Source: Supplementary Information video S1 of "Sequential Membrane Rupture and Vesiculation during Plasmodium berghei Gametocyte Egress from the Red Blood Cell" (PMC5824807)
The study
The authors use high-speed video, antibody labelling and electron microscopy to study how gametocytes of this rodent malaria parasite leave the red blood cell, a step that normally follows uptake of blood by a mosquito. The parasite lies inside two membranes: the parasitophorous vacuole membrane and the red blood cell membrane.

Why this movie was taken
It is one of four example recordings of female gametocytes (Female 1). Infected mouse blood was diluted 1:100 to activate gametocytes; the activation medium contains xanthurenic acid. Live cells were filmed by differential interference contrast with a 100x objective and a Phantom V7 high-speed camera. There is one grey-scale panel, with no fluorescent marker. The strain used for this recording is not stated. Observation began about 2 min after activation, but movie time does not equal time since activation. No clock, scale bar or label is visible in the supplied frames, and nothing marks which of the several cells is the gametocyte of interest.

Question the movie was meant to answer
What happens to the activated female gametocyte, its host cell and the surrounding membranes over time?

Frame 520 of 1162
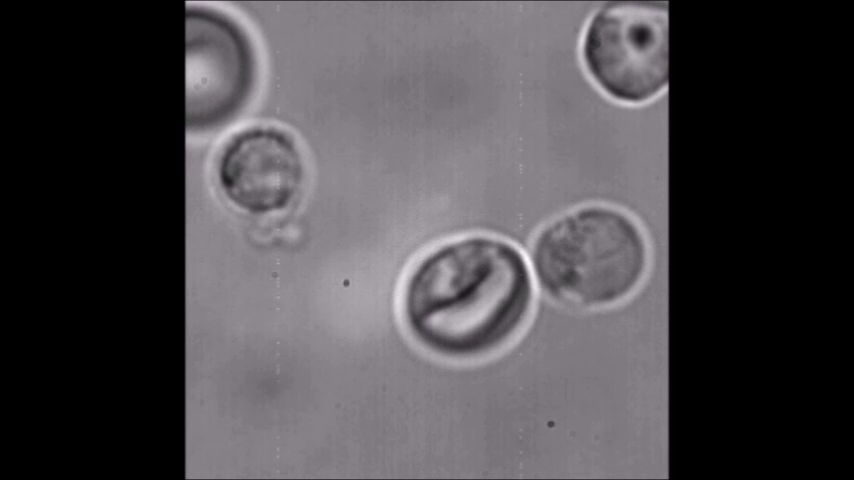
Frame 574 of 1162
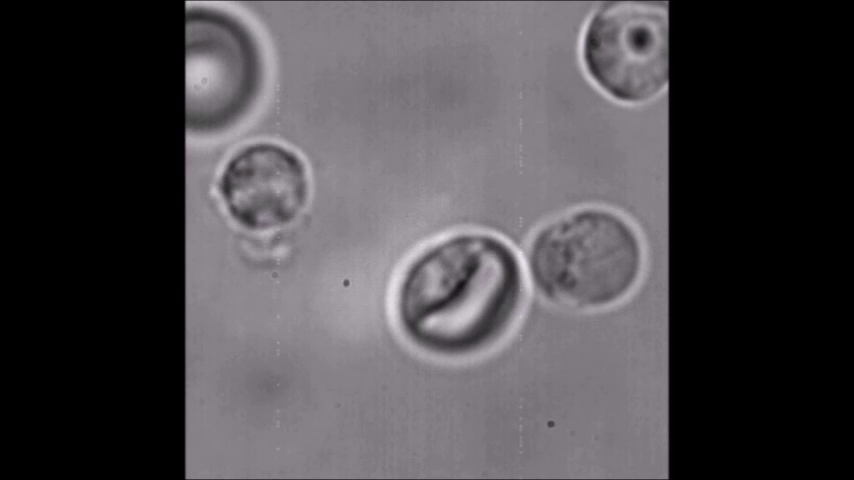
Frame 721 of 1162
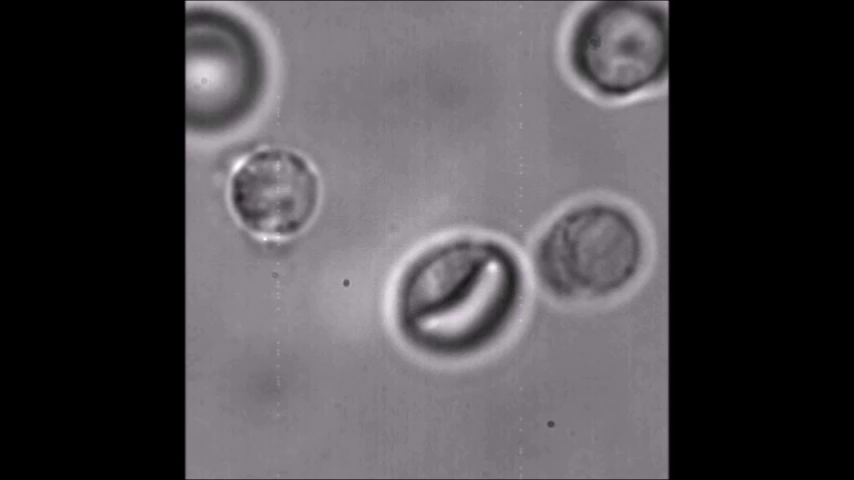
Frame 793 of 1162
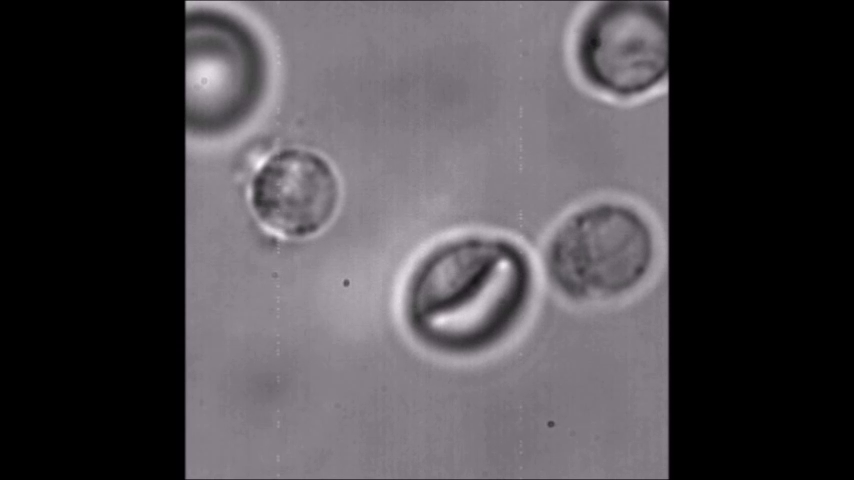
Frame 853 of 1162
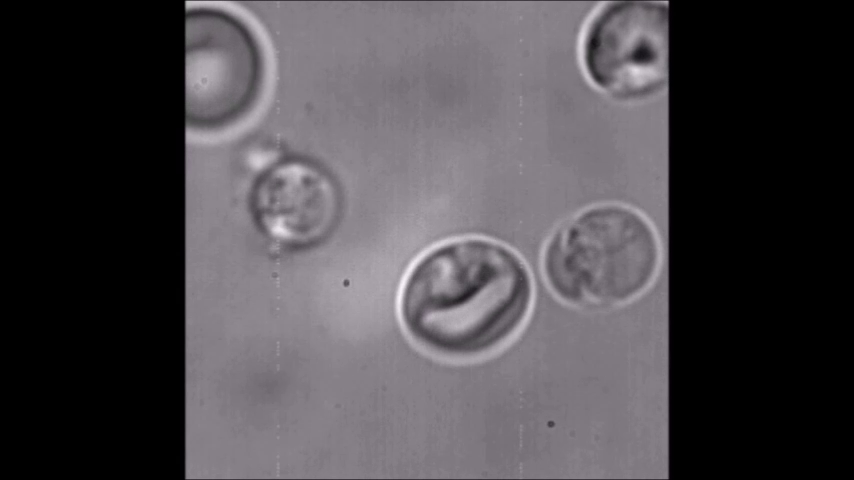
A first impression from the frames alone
Membrane remnants appear in two phases at two sites, so two membranes may be fragmenting separately. Seen: the first lobes sit at the opening from about 465 and reduce to a flat plate by about 700-720. A bump on another side shows near 574, patches opposite the plate show by 664-721, and these become a tuft and then rounded vesicles between about 793 and 907. The two remnants differ in site, order of appearance and final form. Inference: the early cluster could be vacuole membrane released through the pore, and the later patches host membrane vesiculating after collapse. The alternative is one host membrane torn into differently shaped pieces, some of them hidden at first by focus.

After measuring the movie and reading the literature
Malaria gamete sheds its two wrappings in turn
In one female malaria parasite leaving its red blood cell, a first membrane cluster comes out through a hole and a second patch shows later on another side, which fits, but does not itself prove, the order the authors already published: inner wrapping out first, outer wrapping broken up second.

A female malaria gametocyte leaves two wrappings: the vacuole membrane and the red-cell membrane. The first reader saw remnants appear in two phases at two places and guessed that the two membranes break up separately. The deciding test, both membranes marked in one live cell with z-stacks, cannot be run on this unmarked movie.

What is seen, in one cell, is most of the observation. The host outline opens near 5 o'clock at frames 447-453, and lobes come out from about 459. The host outline still surrounds the far side until about 567. The gamete then moves about 17 pixels towards the lobes, while a nearby red cell barely moves in that direction. A bump shows at 9 o'clock during release. A patch at 10-11 o'clock follows, rising from 30 to 86 grey levels between 657 and 721. Focus also improved up to about 685, so only the rise from 62 to 86 is at matched focus.

Some parts need correcting. The first remnant does not stop as a plate: it drifts to about 7 o'clock, then is too faint to follow with certainty after about 849. The sites are about 115 degrees apart, not opposite. Rounded vesicles are clear only by 961-997, along with defocus, so the contrast in final form is weak. The neighbour's halo hides the second site before about 575. The two remnants also drift the same way, which one connected membrane could explain.

Of three scorable females, two release lobes before the gamete is free: this one and S4a. S2 leaves its plate behind instead. Two separated sites occur in one of three.

The best reading is vacuole vesicles first, host membrane second, mixed at the first site. For this cell it is inference from the authors' markers in other cells, where both kinds end up intermingled (Fig. 5d).

It is the paper's own result. Fig. 1c,d describes this very cell as extruding vacuole vesicles through a single pore, then ending with both membranes vesiculated nearby. Fig. 5c,e shows the vacuole marker leaving a host-marked shell, and Fig. 9A draws the model. A later mutant study scores the two ruptures separately. Only the angular layout is unreported, and in one unmarked cell it has little weight.

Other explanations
1. One host membrane torn into pieces. For: A and B keep a nearly fixed spacing and drift the same way, as two cut edges of one retracting cup would; bright lips flank the pore at 545-567. Against: lobes emerge while the host outline is still largely present; labelled vesicles in that position in other cells carry SEP1. As the sole source 15%; as a contributor to A after 580 about 60%. Not separable here without a marker.

2. B was already formed and hidden by focus or the neighbour's halo. For: total occlusion before about 575; focus shifts near 575, 640, 850 and 890; part of B's rise tracks focus. Against: no patch at 581-633 after the cell left the neighbour, though that is a different focus state; the rise from 62 to 86 at matched focus. 25%.

3. B was pulled from the neighbouring red cell. For: same side, previously in contact. Against: B stays on the gamete when it shifts 18 px at 761-797, about 10 px relative to the central red cell, and remnants stay on that side of the gamete to the end. The neighbour's own motion was not measured. 5%.

4. Pieces of A migrated round the gamete. For: A drifts clockwise. Against: both ridges coexist at 641-845 with no track joining them. 7%.

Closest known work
PMC5824807 (opened; source, nearest): same movie and same interpretation, with SEP1/TER-119 labelling; left as new is only the angular layout in one cell. PMC7349110 (opened by keyword): SEP1/TER-119 in P. berghei scores the two ruptures separately; 50% of gep(-) males have vesiculated PVM and 5.5% ruptured RBCM; fixed cells, no remnant positions in the passages read. PMC8853644 (opened by keyword): P. falciparum males, inside-out order and a usually single pore; no two-site remnants in the passages read. PMC5104695 (MTRAP; abstract opening only, not opened): needed for vacuole membrane disruption and gamete egress.

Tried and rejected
Automatic texture-weighted centring failed and was replaced by hand-seeded centres with edge refinement, good to a few pixels. Interior-texture rotation at 661-845 gave no consistent rotation (within 0.2 h), but fixed illumination shading could bias it to zero, so it is not used. My earlier wording that B's whole 2.9-fold rise was in stable focus was too strong: focus also changed at 657-685. My earlier count of S2 as a repeat is withdrawn: the authors place it on their other route. No splice was found; the jump at 179-185 is a field shift before the finding. S3 too faint to score. No male movie and not S4b opened.

